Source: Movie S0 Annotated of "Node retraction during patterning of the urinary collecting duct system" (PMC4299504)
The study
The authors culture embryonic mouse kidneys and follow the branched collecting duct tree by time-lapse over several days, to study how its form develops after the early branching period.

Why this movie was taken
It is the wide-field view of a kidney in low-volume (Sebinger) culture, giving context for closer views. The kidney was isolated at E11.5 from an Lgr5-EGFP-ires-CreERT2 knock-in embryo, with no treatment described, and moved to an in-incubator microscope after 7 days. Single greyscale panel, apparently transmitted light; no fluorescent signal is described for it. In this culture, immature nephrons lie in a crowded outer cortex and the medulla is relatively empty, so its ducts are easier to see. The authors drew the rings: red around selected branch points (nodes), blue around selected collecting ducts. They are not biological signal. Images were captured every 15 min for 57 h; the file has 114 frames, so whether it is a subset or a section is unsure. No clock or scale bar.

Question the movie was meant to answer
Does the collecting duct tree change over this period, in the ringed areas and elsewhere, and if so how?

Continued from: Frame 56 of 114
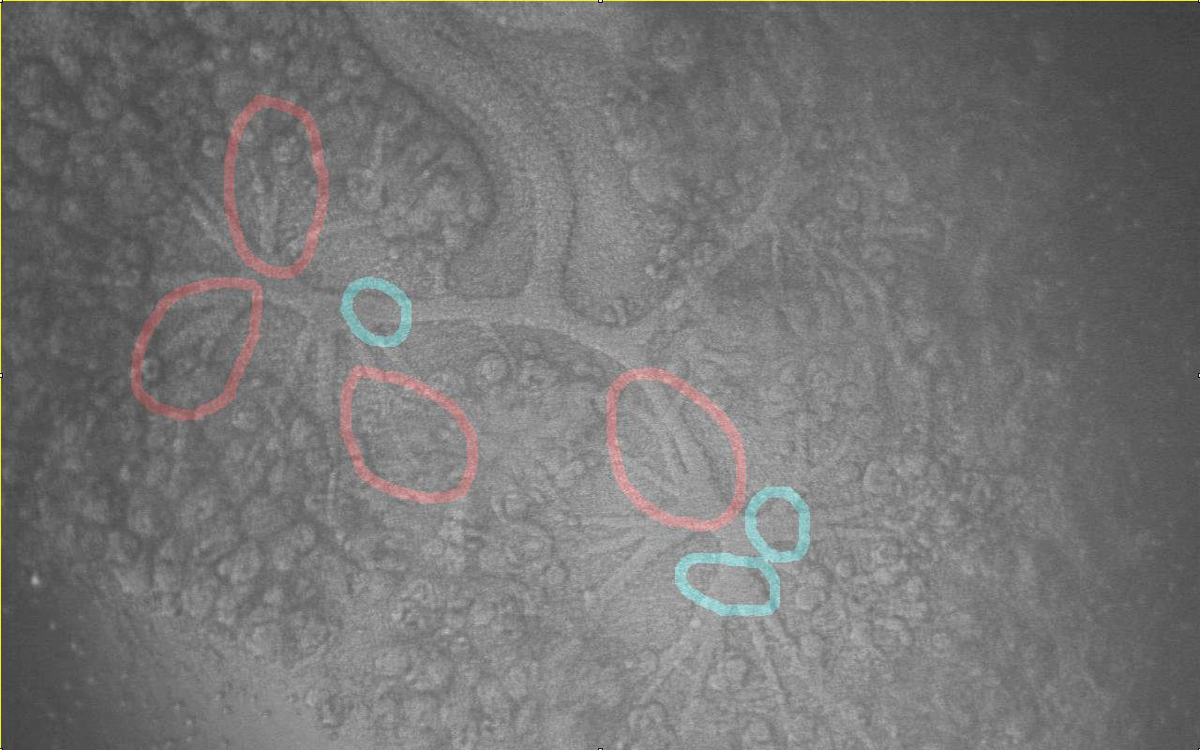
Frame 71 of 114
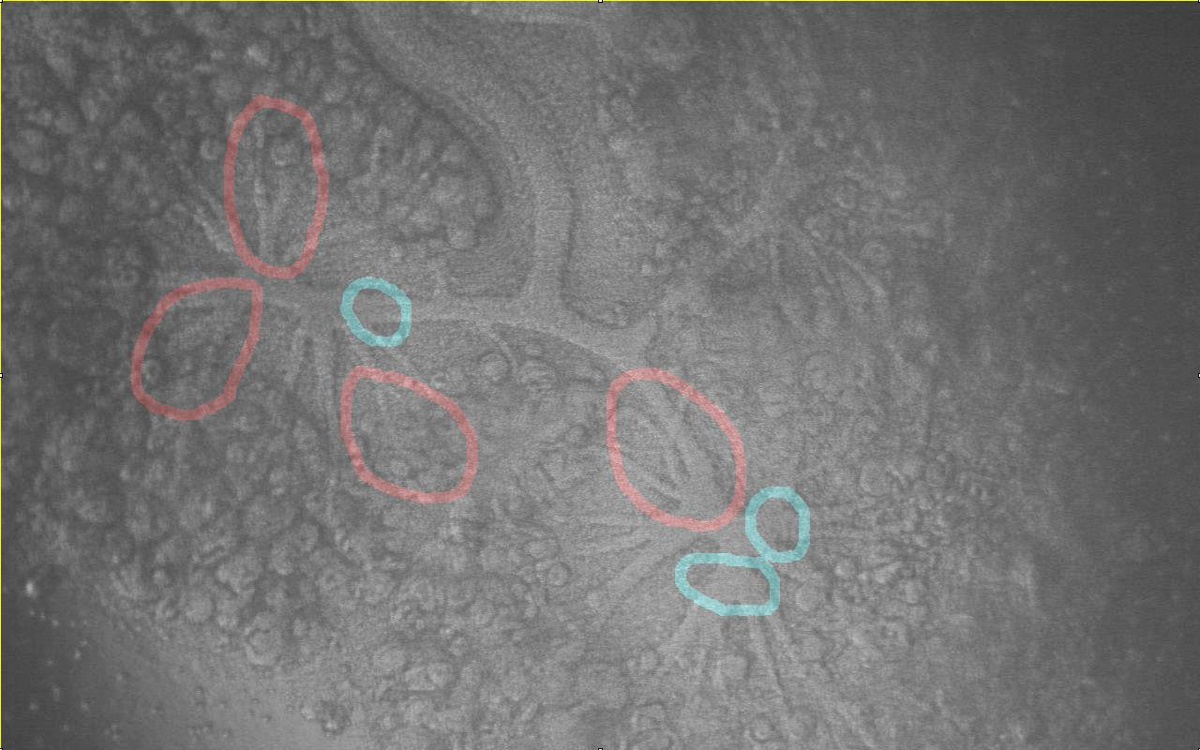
The collecting duct tree is remodelling slowly at its nodes and thickening along its larger ducts, while its framework stays fixed over these 15 intervals, about 4 to 7.5 hours. In the large ringed node, the slender duct beside the arm loses more of its stem. One daughter now curves away close to the hub, while another seems to cross the arm. This continues the suspected change from Y to V. The fork nearest the ureter-side lobes has moved only slightly farther down.

The blue-ringed ducts keep their length and grow in girth. The lower one is now nearly half as wide again at its neck as at the start, and the arm beyond the T-junction has begun to broaden too. Such a change would fit epithelial cells leaving retracting stems for the parent duct, but division, fluid in the lumen or flattening are also possible.

The ducts beside the single blue ring stand clearly apart at the arm. They already left it separately in the opening frames, so they are not newly formed there. Cortical bodies in the close-up keep their positions, which argues against simple stretching or drift of the explant.

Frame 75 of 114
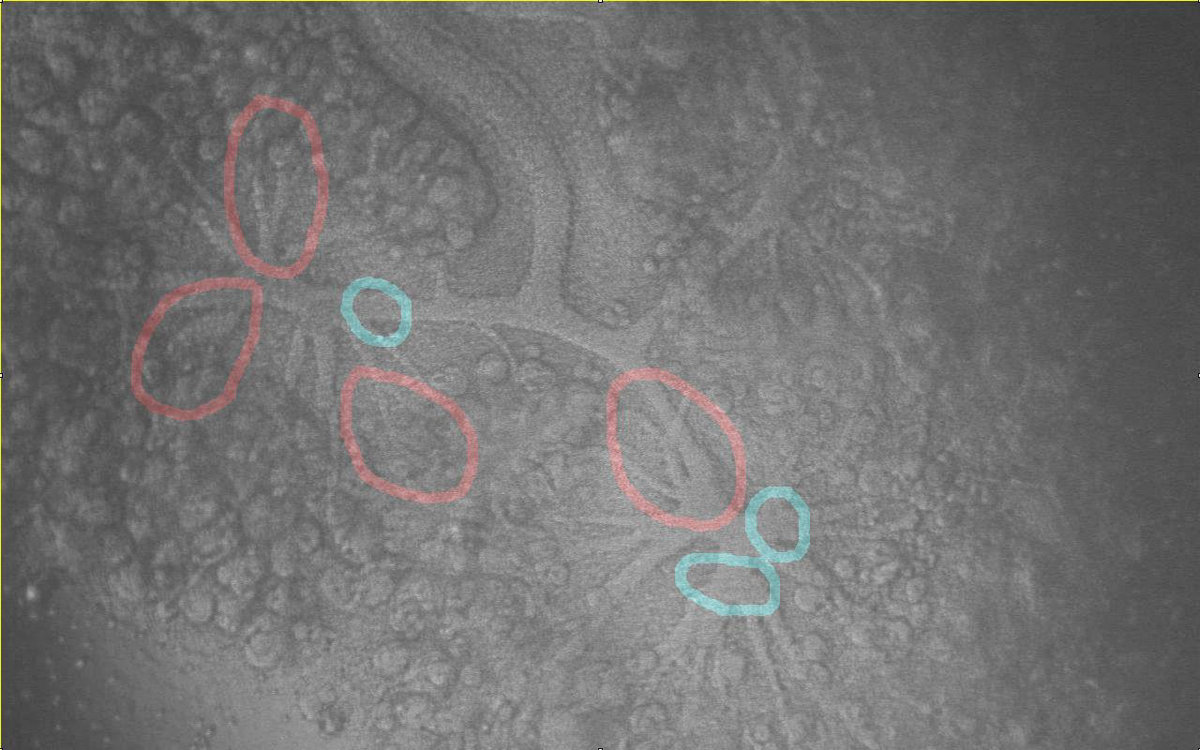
The collecting duct tree did not visibly remodel further over these four intervals, about 1 to 2 hours. The small fan beside the single blue ring still has its ducts separated close to the arm. Because this holds as sharpness rises and falls, it modestly supports the view that the ducts really do part near their origin. In the large ringed node the daughter ducts also stay distinct, but their inner outlines vary too much from frame to frame to show further widening. The node nearest the ureter-side lobes stays forked low down, and the blue-ringed segments keep their length.

A slender duct in the node below the single blue ring is traceable again, and the ureter wall and neighbouring cortical bodies are crisper. These changes fluctuate together, so they probably reflect focus rather than new epithelium. If cells are passing from stem to daughter ducts, the shift is too slow to detect over an hour or two, consistent with gradual rearrangement in sealed tubes.

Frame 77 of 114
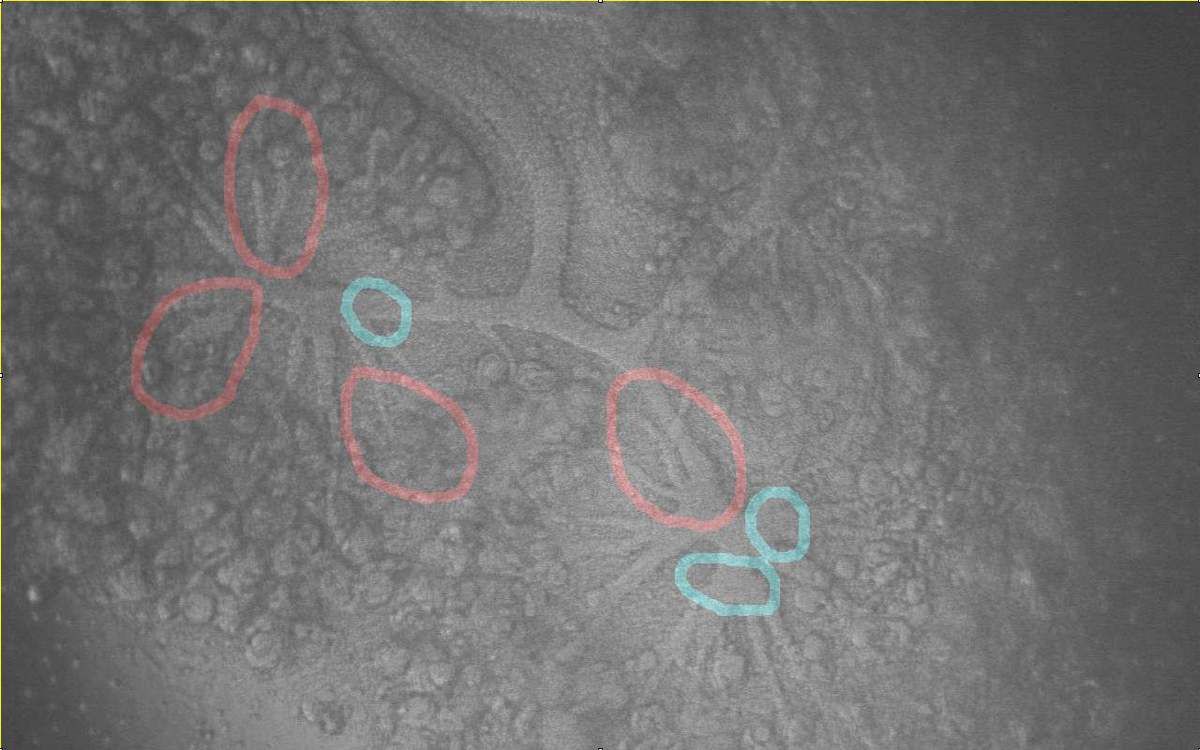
The collecting duct tree shows no visible remodelling over these two intervals, about 30 to 60 minutes. The ducts in the large ringed node still run separately nearly to the main arm, the small fan beside the single blue ring stays open at its base, and the node nearest the ureter-side lobes remains forked low down. The blue-ringed segments keep their length.

Toward the far cortical margin, a set of curved, roughly parallel tubules becomes easier to follow while the side arm's fan softens. The brightest of these tubules keeps its position and curvature throughout, so it was already present and focus has probably shifted. Whether these are bending collecting ducts or parts of elongating nephrons cannot be told without labels. The open forks persist through another change in sharpness, but this is too short a test to strengthen the case for a moving branch point much.

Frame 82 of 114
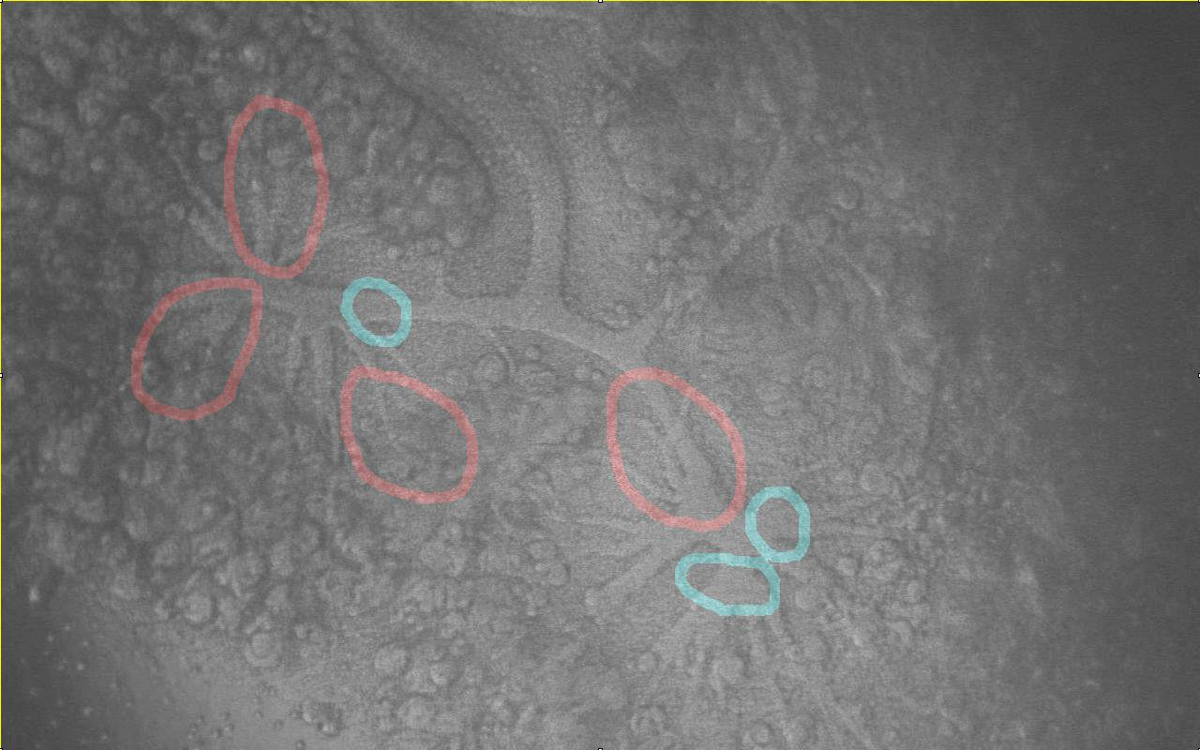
The collecting duct tree keeps its form over these five intervals, about 1 to 2.5 hours, with no node movement beyond the changes in sharpness. The small fan beside the single blue ring still has its ducts parted at the arm, the large ringed node keeps its separate daughter ducts although their edges have softened, and the blue-ringed segments hold their length. The fork in the node nearest the ureter-side lobes fades gradually without its visible ducts shifting, so this is probably focus rather than rejoining of the branches.

The side arm is now continuous from its root beside the T-junction out to its fan, which strengthens the view that it is a major branch of this tree. A slender duct also becomes traceable between the arm by the single blue ring and the node below it, suggesting that this node is fed directly from that arm. Any cell rearrangement in these walls remains too slow to see over this interval.

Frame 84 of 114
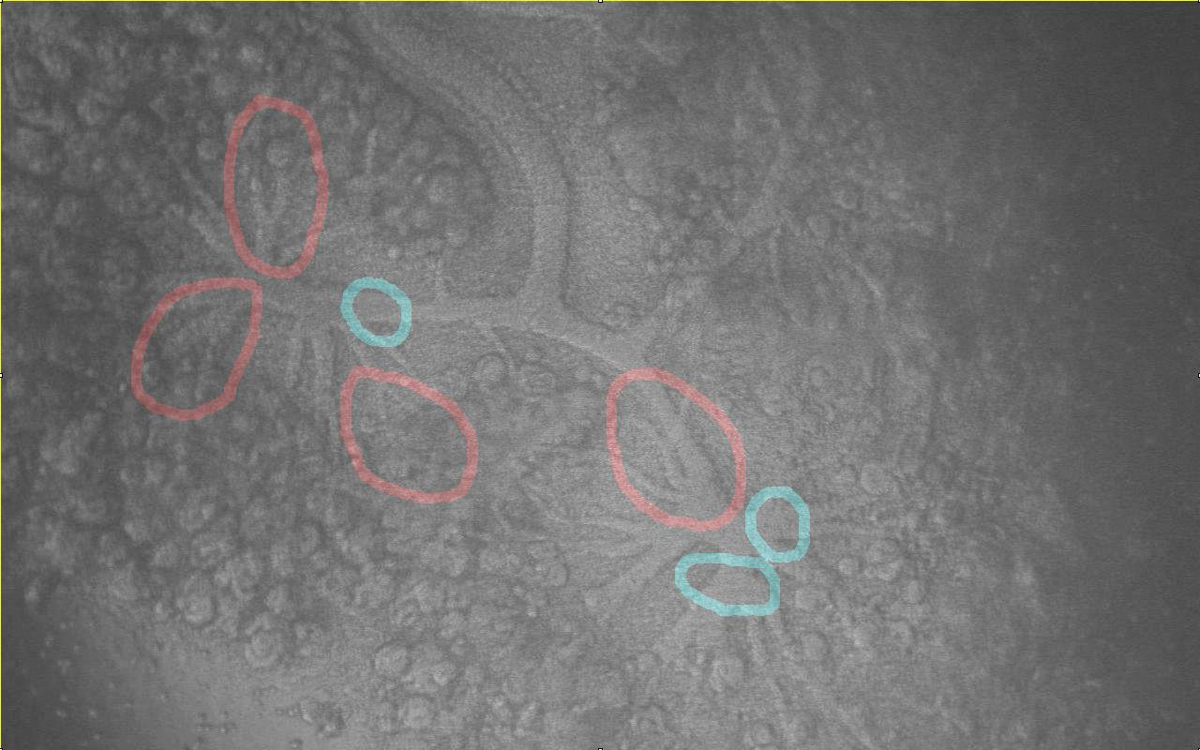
The collecting duct tree did not visibly remodel over these two intervals, about 30 to 60 minutes. The T-junction, main arms and blue-ringed segments hold their layout, the large ringed node keeps its daughter ducts separate, and the small fan beside the single blue ring stays open at the arm.

The node nearest the ureter-side lobes shows its low fork again, in the same place as before. That supports the view that its earlier fading was a loss of focus rather than rejoining of branches. Beside the lower blue-ringed segment, what looked like a broad band is now easier to follow as several slender ducts converging on a common region. Epithelium is unlikely to split a tube lengthwise this fast, so these ducts were probably already there. The side arm softens meanwhile, and the bright tubule near the far margin keeps its position and curvature. Any cell rearrangement at the nodes remains too slow to detect here.

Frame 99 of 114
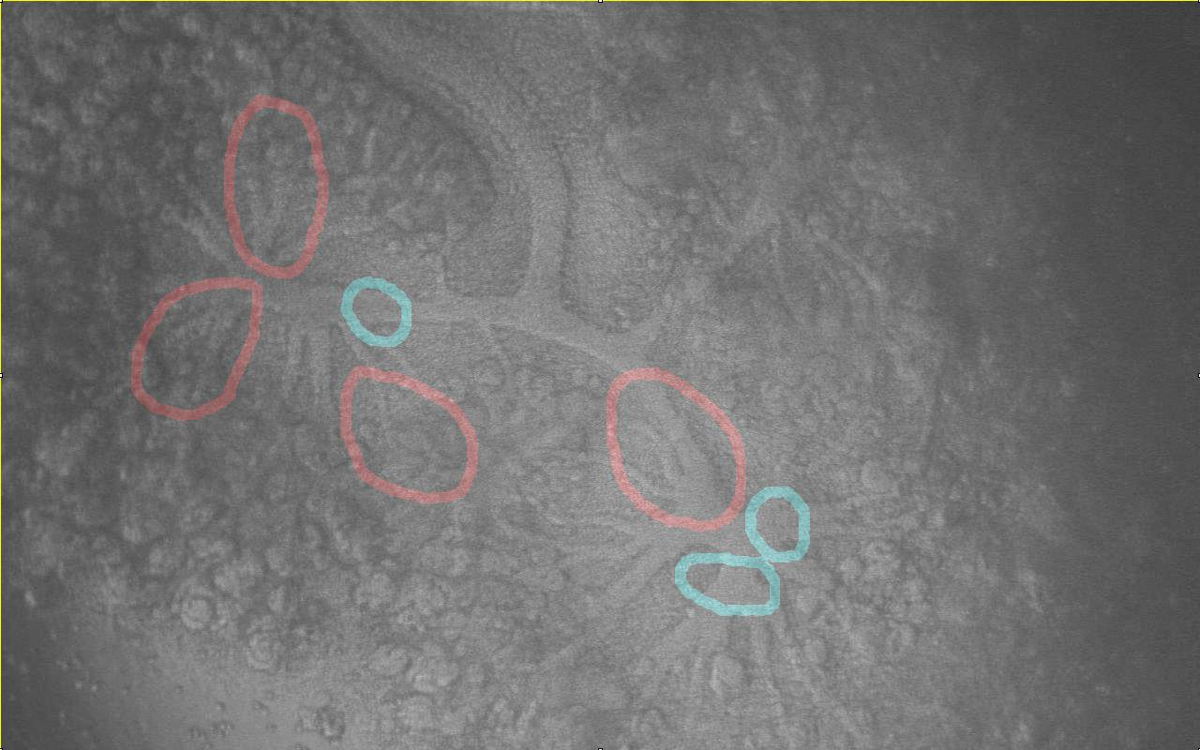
The collecting duct tree keeps its framework over these 15 intervals, about 4 to 7.5 hours, but its larger ducts keep thickening and its forks keep closing on their parents. The arm within the single blue ring is now more than a quarter wider than in the opening frames, the other two blue-ringed ducts are broad too, and the ureter's epithelial tube beside the T-junction has widened. The node nearest the ureter-side lobes has lost about half of its stem, so its ducts diverge from low down as a near V. In the large node, only a short stem remains between the hub and the parting daughters.

Beside the single blue ring, the ducts run as a comb of nearly parallel tubes. They were separate at the arm from the start, and the change is that the two farthest from the T-junction have swung into line rather than diverging.

The rounded bodies in the ureter-side lobes have softened, so focus has probably moved toward the ducts, and new branching is not needed to explain them. Both walls of the thickened ducts can still be followed as they move apart, and cortical bodies near the margin hold their places, so neither blur nor general stretching readily explains the added girth.

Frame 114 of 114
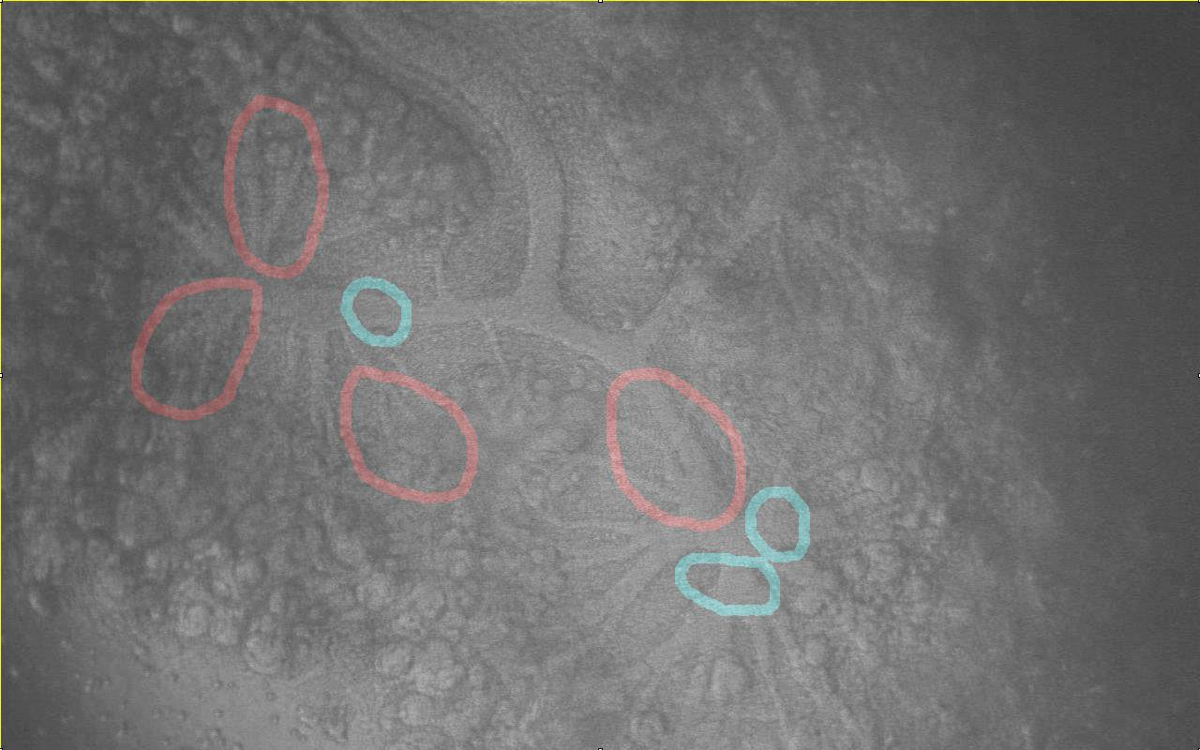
The collecting duct tree ends the film with its framework intact, its larger ducts stouter and its forks nearer their parents, though little changes in these last 15 intervals, about 4 to 7.5 hours. In the node nearest the ureter-side lobes, slender ducts converge close to the main arm on a short remaining stem. The comb beside the single blue ring and the ducts in the large node have softened without rejoining, while cortical bodies near the margin sharpen, so focus has probably moved back toward the nephrons.

Two short side ducts near the T-junction can be traced along the arm. They were already there in the opening frames, so they are not new branches.

Over the whole film, the stem of the node nearest the lobes has lost about half its length, so a Y has become nearly a V. The arm in the single blue ring is about a third wider and the neck of the lower blue-ringed duct about 40% wider, while their lengths have not measurably changed. Epithelial cells may be passing from retracting stems into parent or daughter ducts, but this wide view cannot show which cell behaviour is responsible.

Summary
The kidney builds its collecting duct tree by ureteric bud branching, and nephrons form around the tips. Afterwards the ducts must be rearranged while their epithelium and lumen stay continuous. The 114 frames span about 28 h if consecutive captures were kept, or about 57 h if every second one was.

The trunk, T-junction, main arms and side arm kept their plan throughout. Two slow, local changes ran together. First, forks retreated toward their parents. In the node nearest the ureter-side lobes, the stem below the fork shrank gradually, by nearly a third by frame 43 (10.5–21 h) and by about half by frame 99 (24.5–49 h), so a Y became nearly a V. In the large node, a slender duct running back beside the arm lost about half of its stem. Second, the larger ducts thickened without measurably changing length. The arm in the single blue ring widened by about a third. The lower blue-ringed duct widened by about 40% at its neck, mostly by frame 71 (17.5–35 h), and more where it splits. The unringed arm beyond the T-junction and the ureter also broadened. Drifting focus made many other ducts come and go.

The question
Yes. The tree changes by remodelling existing nodes and ducts rather than by visible new branching. Branch points retreat toward the parent duct, and the parent ducts grow in girth. Frames 12, 43 and 99 show the retreat best in the node nearest the ureter-side lobes, and frames 12, 56 and 99 in the large node. Outside the rings, a fork among the slender ducts on the other side of the large node's hub also moves toward it. Frames 2, 56 and 114 show the thickening of the blue-ringed ducts. The other two red-ringed nodes were too variable to judge.

Blur or drift does not readily explain this: both walls of the widened ducts move apart traceably, a cortical body near the arm's far end shows no matching growth, and widely separated landmarks stay within about 3% of their original spacing. That spacing also argues against the whole explant spreading. Tubes might still flatten locally. In this low-volume culture, surface tension has been proposed to squash the organ (PMC2866658). Cells moving from stems into parent ducts, cell division and fluid in the lumen are all possible causes, and no cells were resolved.

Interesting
1. Retracting forks and thickening parents occur together. Cells lost from a shortening stem could be what widens the parent. Confidence is good for both changes, low for the link. Live confocal imaging of a Hoxb7-driven membrane reporter, with mosaic labelling, could show where stem cells go. Counting cells around each duct would separate added cells from a swollen lumen.

2. Several ducts leave the arm at almost one place beside the single blue ring. They are already separate in frame 1, and those farthest from the T-junction become more parallel by frame 99. Earlier forks may have merged here before filming began. Confidence is good for the arrangement, low for its origin. Filming the same kidney from an earlier culture day would test it.

3. Two short side ducts near the T-junction persist from the first frame to the last. The one on the side away from the ureter runs to rounded cortical bodies, so it may carry nephrons rather than be a stalled branch. Confidence is good that they persist, low on their fate. Whole-mount E-cadherin and calbindin staining with tip and nephron markers would show where they end.

4. Rounded cortical bodies at the margin on the same side as the neighbouring ringed nodes look larger and more prominent by frames 77–114. Nephrons may be growing or dilating, but focus or flattening could mimic this. Confidence is low. Z-stacks with WT1 and LTL staining, plus volume measurements over time, would test it.

